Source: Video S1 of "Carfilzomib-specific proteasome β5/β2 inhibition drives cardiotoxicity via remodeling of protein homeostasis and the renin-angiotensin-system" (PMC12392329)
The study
The authors compare two myeloma drugs that inhibit the proteasome, bortezomib and carfilzomib, and ask how each affects cardiomyocytes. Contraction is filmed before and after a 1 h treatment with DMSO (solvent control), bortezomib (300 nM) or carfilzomib (2,500 nM).

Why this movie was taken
It most likely belongs to the DMSO control pair. The cells are neonatal cardiomyocytes from 1- to 3-day-old BALB/c mice, grown on laminin to a confluent, spontaneously beating monolayer and filmed 3 to 4 days after isolation. One panel: unstained cells in greyscale; red marks are motion vectors computed by image analysis, not a fluorescent marker. The methods give 10 s recordings at 60 frames per second; many frames in this file are repeats. No clock or scale bar is visible in the frames shown.

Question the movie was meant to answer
Where, how strongly and with what rhythm does the monolayer move in this recording?

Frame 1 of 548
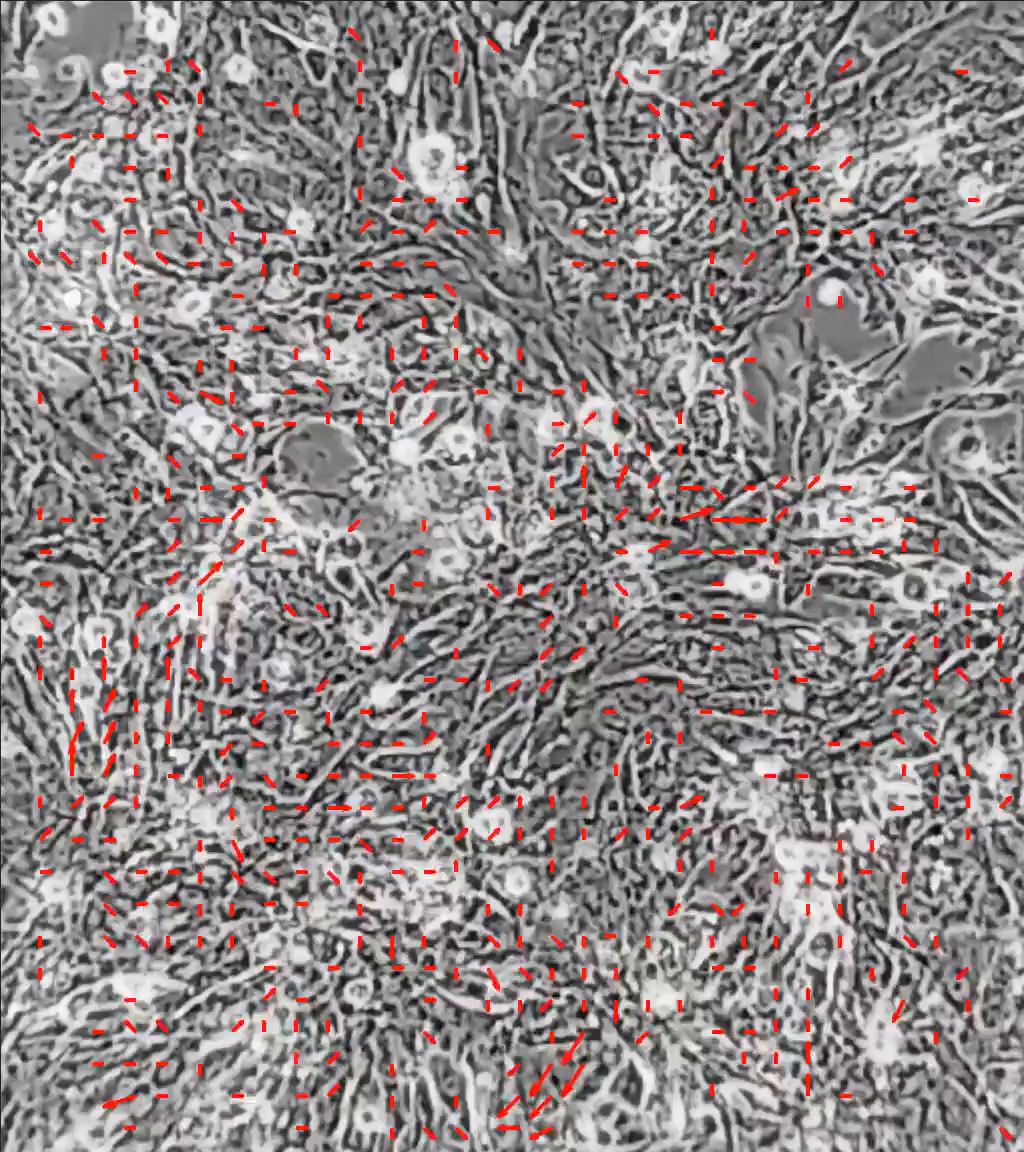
Neonatal mouse cardiomyocytes form a near-confluent sheet here, their elongated bodies packed into bundles that run in different directions, with a few smooth gaps that are probably bare laminin or very thinly spread cells. Round, phase-bright cells on top are probably dead or loosely attached. Non-muscle cells such as fibroblasts usually accompany these cultures, but cannot be identified without a marker.

In such sheets, spontaneously depolarising cells set the pace and gap junctions pass the action potential on. Calcium entering through L-type channels triggers release from the sarcoplasmic reticulum, sarcomeres shorten, and calcium reuptake lets them relax. Proteasomes clear damaged and misfolded proteins that this constant work produces; the study asks whether blocking them disturbs contraction. This recording probably supplies the solvent-control baseline.

At this moment most of the sheet is moving, but unevenly. Most motion vectors are minimal dashes, close to the smallest step the analysis resolves, while longer arrows cluster in a few bundles and point different ways, often along the local cell axis. Those patches are either pulling or being pulled by neighbours. One frame cannot separate early shortening from late relaxation, or reveal the rhythm.

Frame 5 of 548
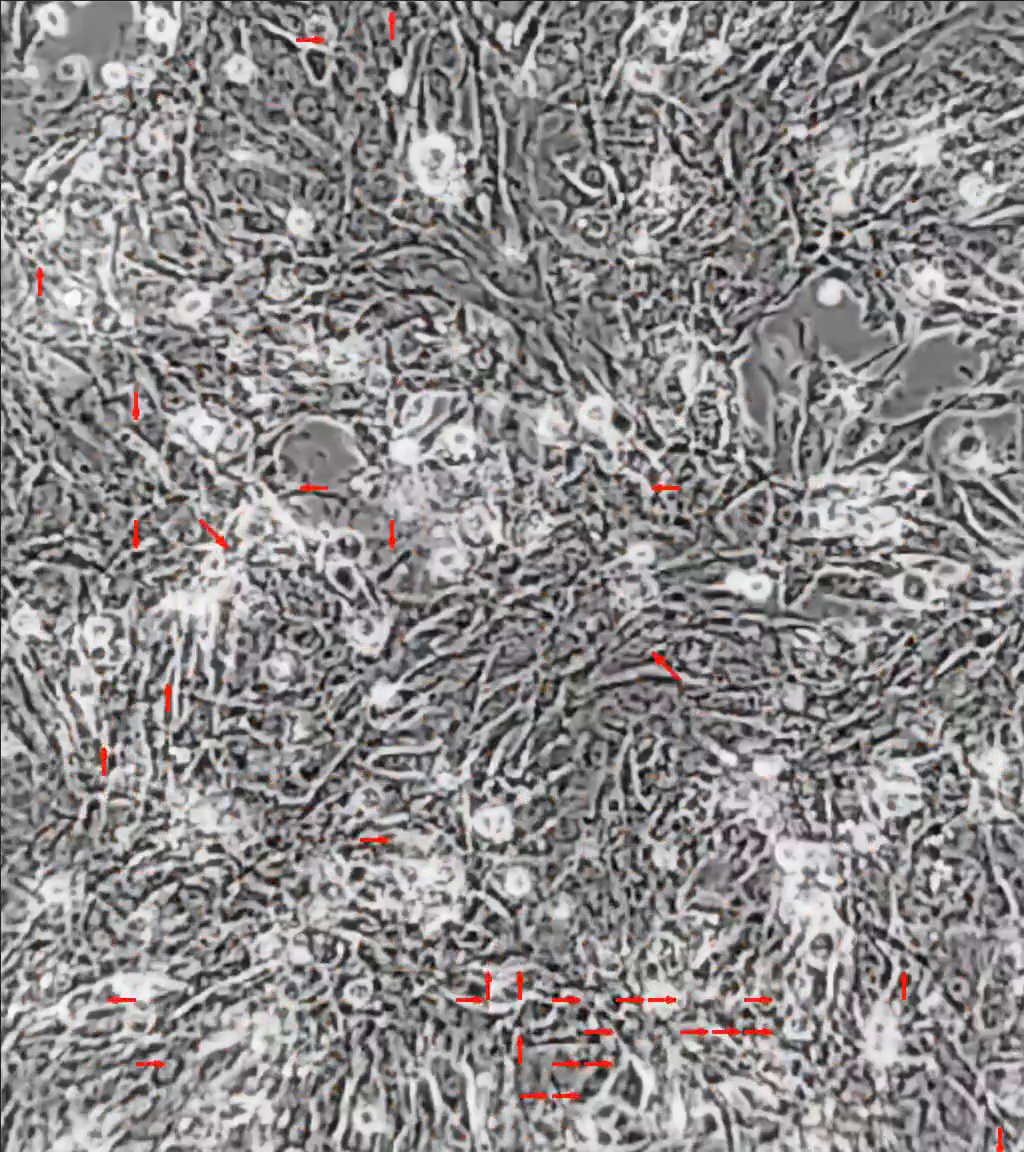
The sheet is coming to rest, and its patches do not all stop together. Motion that was spread over most of the monolayer shrinks to a few scattered sites, and the last coherent movement is in one patch of cells around a small smooth area. In that patch the cells first moved obliquely, then reversed into mostly sideways motion. A parallel bundle elsewhere kept moving along its own axis in one direction while its motion died away.

This is probably the end of a beat: calcium is pumped back into the sarcoplasmic reticulum, cross-bridges detach, and elastic recoil returns the cells toward resting length. The reversed patch may be relaxing late, or being pulled back by its neighbours; the vectors cannot separate these. A pause at peak shortening would also look still, so later frames must decide. Arrow length seems rescaled in each frame, so the number of moving sites is the safer measure of how much of the sheet moves.

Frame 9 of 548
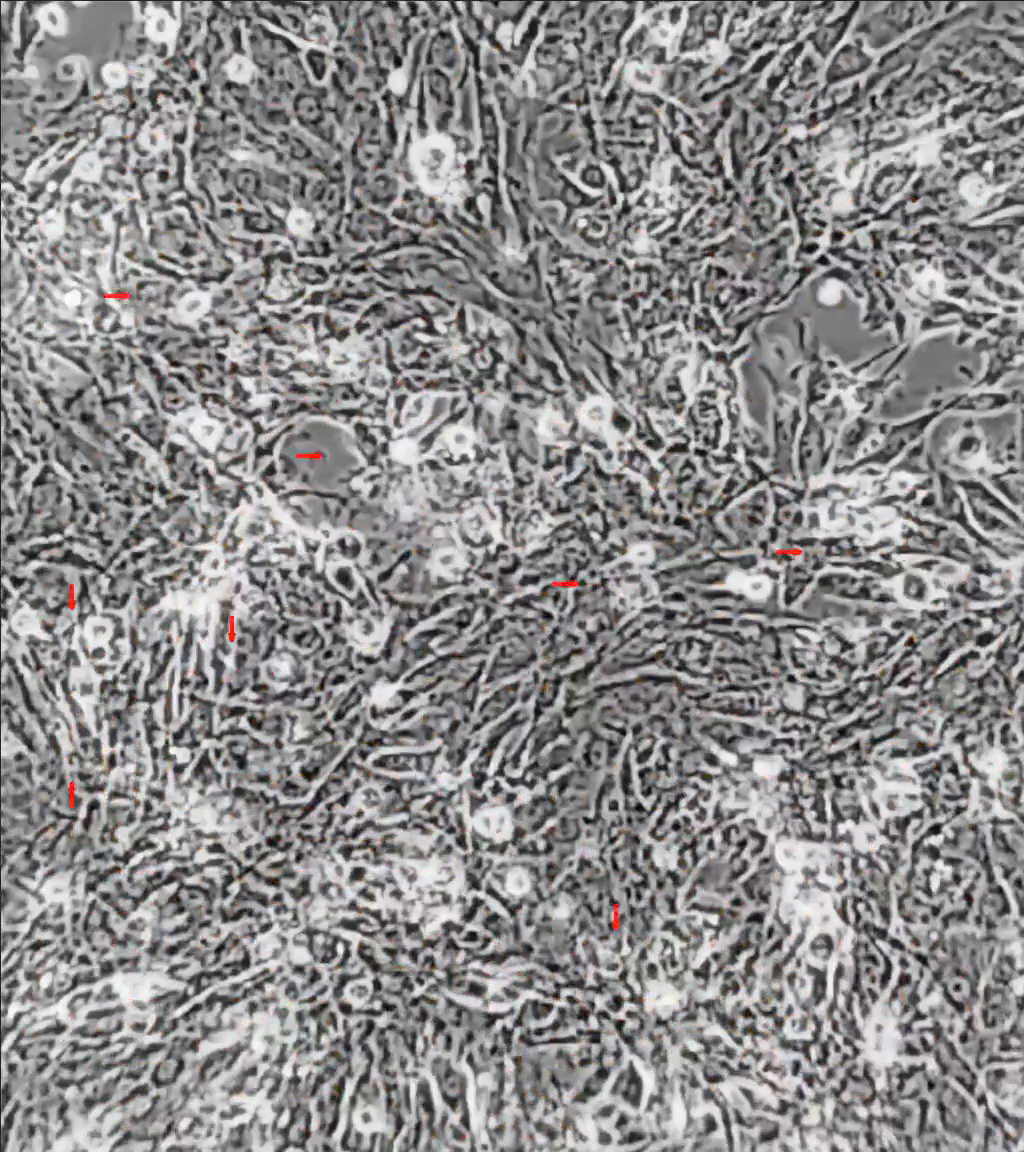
The monolayer is now at rest. The patch that was still moving sideways stopped almost at once and did not move back, and motion across the sheet fell to almost nothing, with a single vector one frame ago. The eight vectors present now are isolated, no two neighbouring sites move together, and one lies inside a smooth gap with no visible muscle bundle. They most likely mark the detection floor, so they should not be read as a new beat starting.

The lack of a return movement fits the end of relaxation a little better than a pause at peak shortening. If so, the cells are probably in diastole: cytosolic calcium is low, troponin again blocks most cross-bridges, and pacemaking cells drift toward their next threshold. The pause has lasted only about four frames, still too short to exclude held contraction. The direction and spread of the next coherent motion will be the better test.

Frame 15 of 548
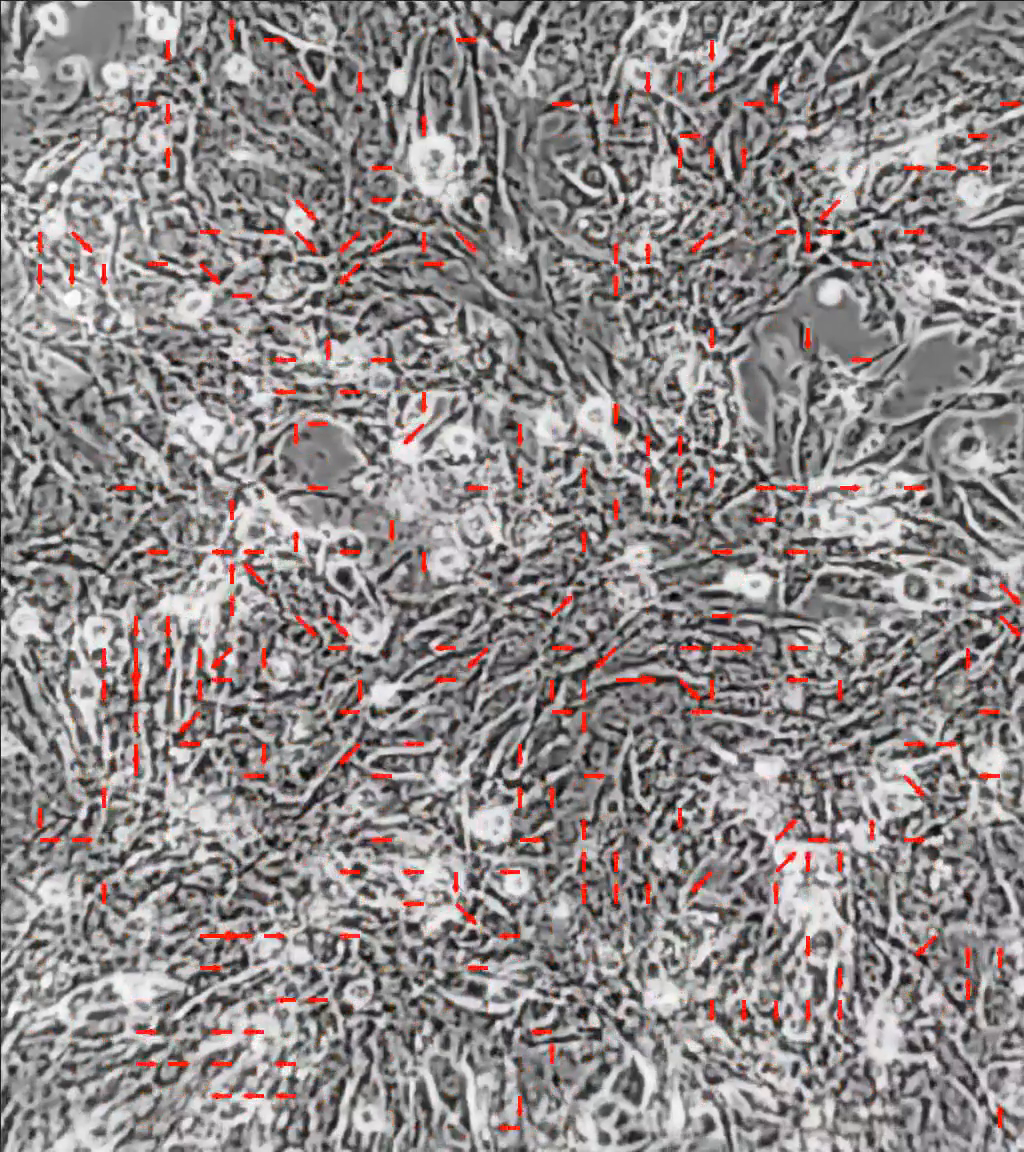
The sheet most likely fires a new beat here. From rest, groups of neighbouring sites begin moving together, mainly in one half of the field near the parallel bundle. One frame later nearly the whole monolayer moves. Motion stays widespread briefly, then thins to the scattered short runs present now. During the broad phase the parallel bundle makes some of the longest steps, along its own axis, so it is among the strongest movers.

This abrupt, nearly synchronous onset fits an action potential spreading through gap junctions and triggering calcium release in cell after cell. The early side may lie nearer the pacemaker, but cells there may simply cross the detection limit sooner, and passive cells can be dragged along. The rapid start supports the earlier reading of the pause as diastole, although delayed relaxation is not excluded. The present lull probably marks shortening slowing toward its peak; a coherent reversal next would support that.

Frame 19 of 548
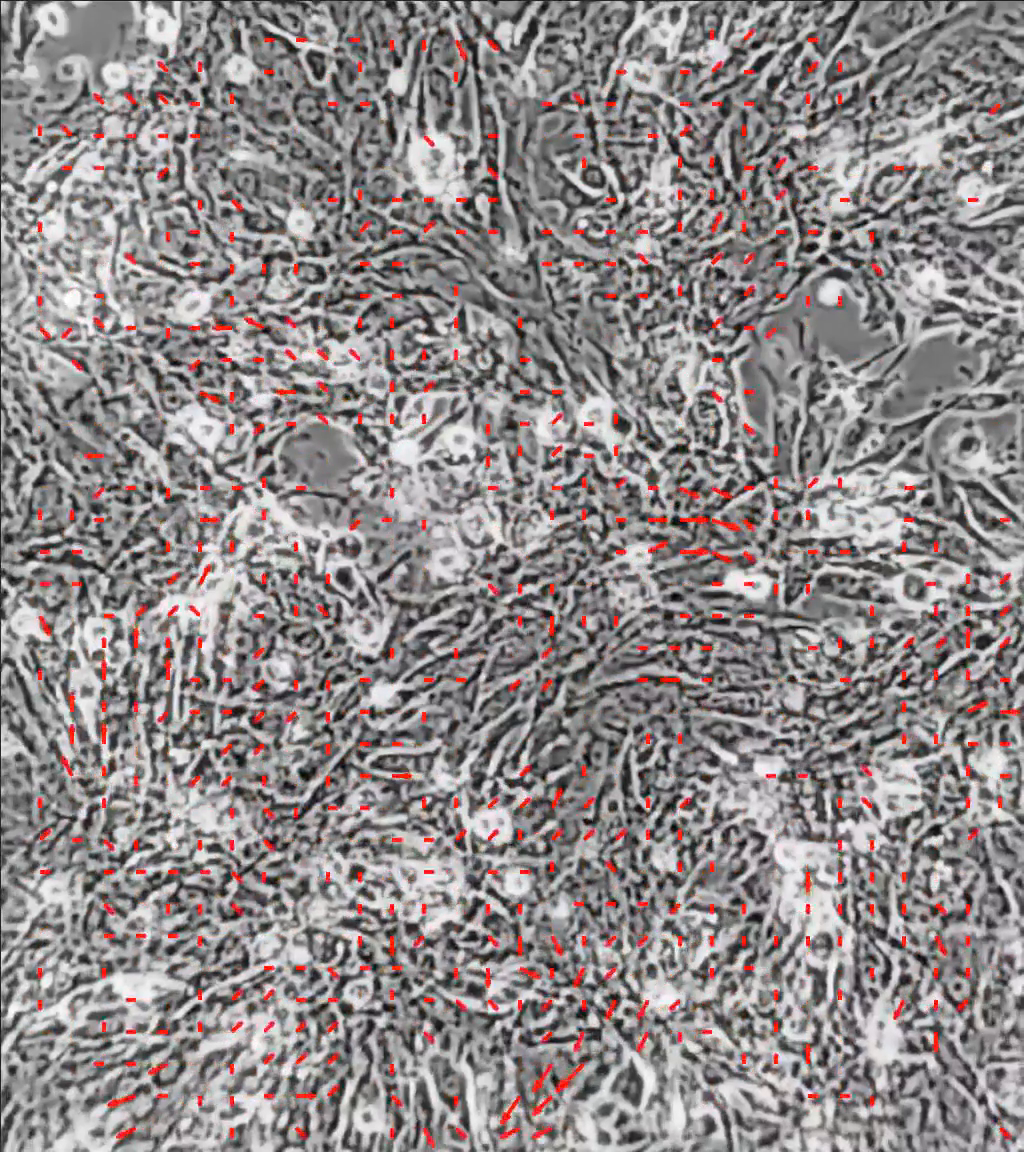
The monolayer has most likely passed peak shortening and is now relaxing, with different patches moving fastest at different times. After the lull, motion spreads again across most of the sheet and stays widespread, outlasting the brief broad phase at onset, while cells have on average come back about a quarter of the way to their rest positions. The strongest movement shifts from cells beside the large smooth gap, to a band across the sheet and a short column of cells, and then to a patch below that gap and an obliquely moving bundle at the edge of the field.

The patch below the gap turns from movement partly toward the sheet's centre to movement in nearly the opposite direction, as predicted. The parallel bundle has not yet turned: it still sits nearly as far from rest as at its peak, so it probably holds tension longer than most of the sheet.

A slower return would fit calcium removal by SERCA and sodium–calcium exchange, with tension lasting longer in some cells. Mechanical tugging between patches, or late local contraction, could also explain the shifting motion. The shorter dashes probably reflect rescaling to the fastest patches, not a weaker beat.

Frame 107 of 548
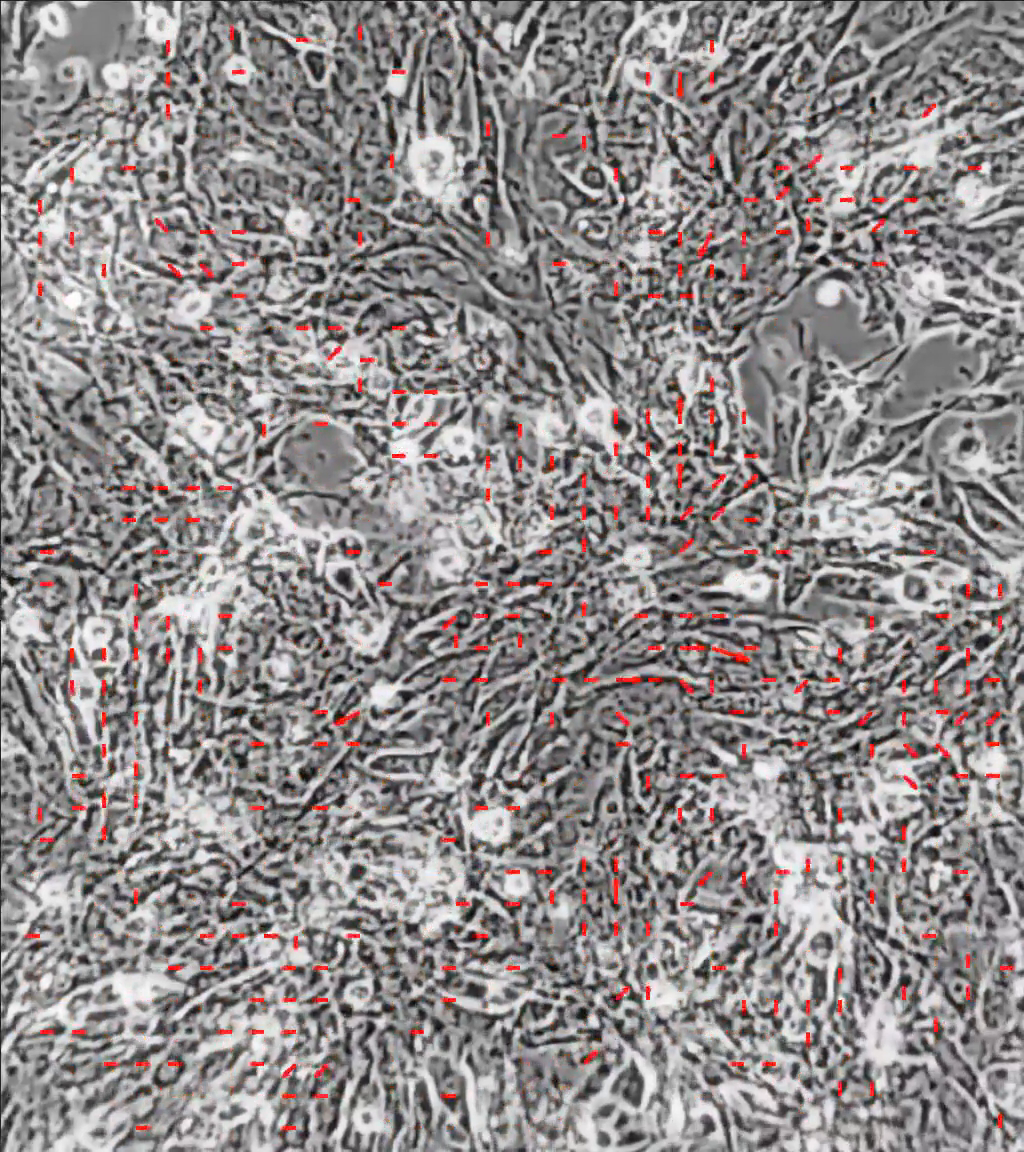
The monolayer keeps beating as a coupled sheet, and each contraction follows nearly the same mechanical pattern. The stages seen earlier recur in order: rest, abrupt spread, a partial lull, then broader motion that fades patch by patch. The same oblique patch at the field's edge moves strongly at the matching relaxation stage. The first grouped motion of this beat again lies mainly on the side with the parallel bundle, with the band beside the large gap also moving early. That band moves one way at onset and nearly opposite late in relaxation, which supports shortening followed by relaxation. Patches still moving during the present lull suggest they reach peak shortening at slightly different times.

Successive lulls lie 18 to 19 frames apart, and five such cycles fill the time since the first lull, so the rhythm is steady. At the stated 60 frames per second, that is roughly three beats per second, if the file keeps the original frame rate. A stable pacemaker and intact gap-junction coupling would explain this. Bundles, gaps and round cells keep their arrangement, so cells probably recoil without lasting detachment or rearrangement.

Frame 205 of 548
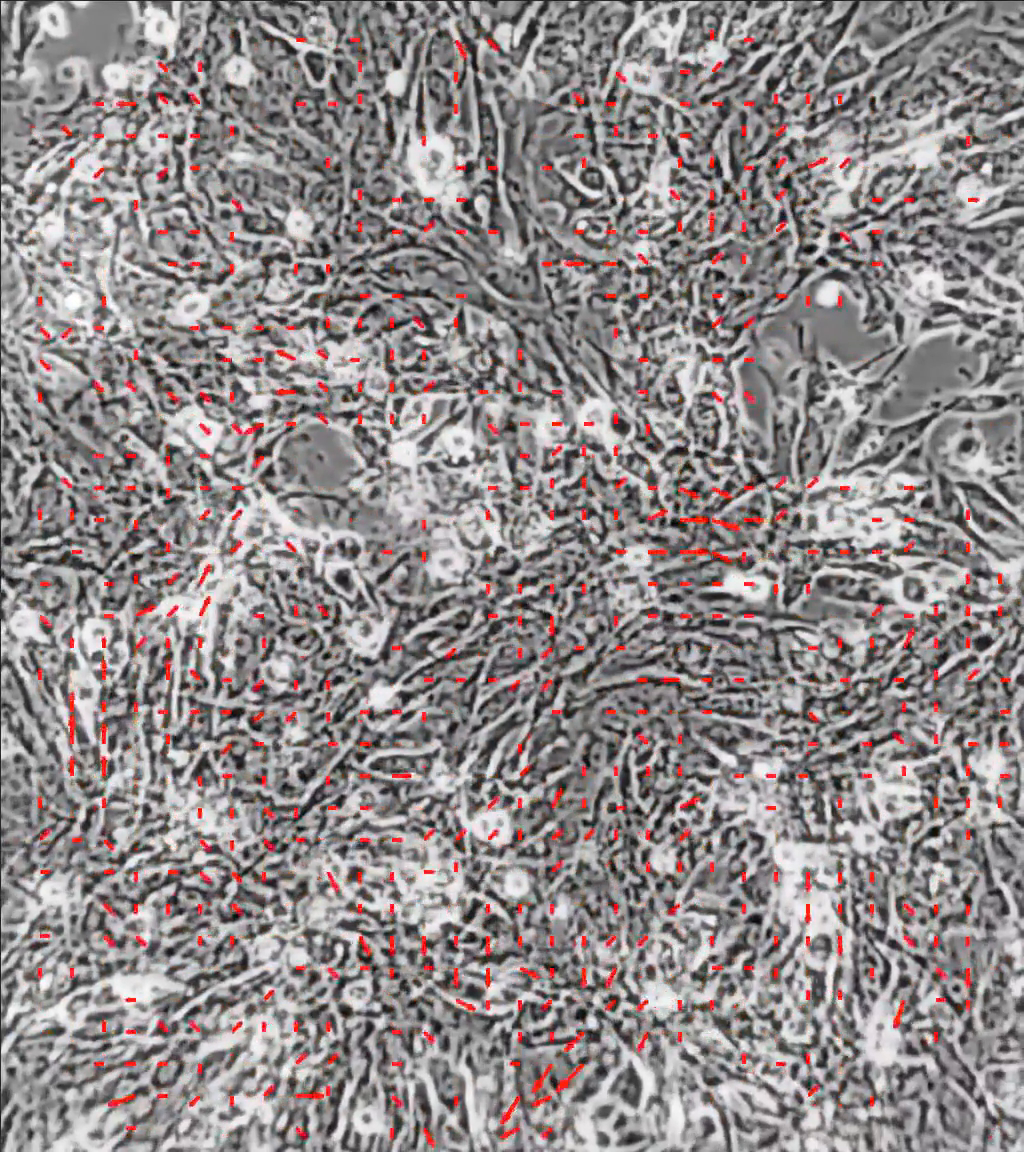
The monolayer is relaxing from another beat, and its contraction pattern has stayed stable over several cycles. The strongest movers match those at the same stage one beat earlier: the band beside the large gap, the parallel bundle and the oblique edge patch. The cycle still takes about 18 to 19 frames, with no visible dropped or extra beat in the cycle shown.

Onset again appears mainly on the side with the parallel bundle before spreading. This repetition makes a consistent activation route more likely, perhaps from a pacemaker there or beyond the field, although stronger shortening could simply make that side detectable first.

Near the oblique patch, cells move one way early in relaxation, then turn sideways in nearly the opposite direction and stop last, much as in the first beat. They are probably a late-relaxing or passively tugged region, fixed by local cell alignment and attachment. Bundles and gaps keep their shape, so cells recover their resting arrangement after each beat.

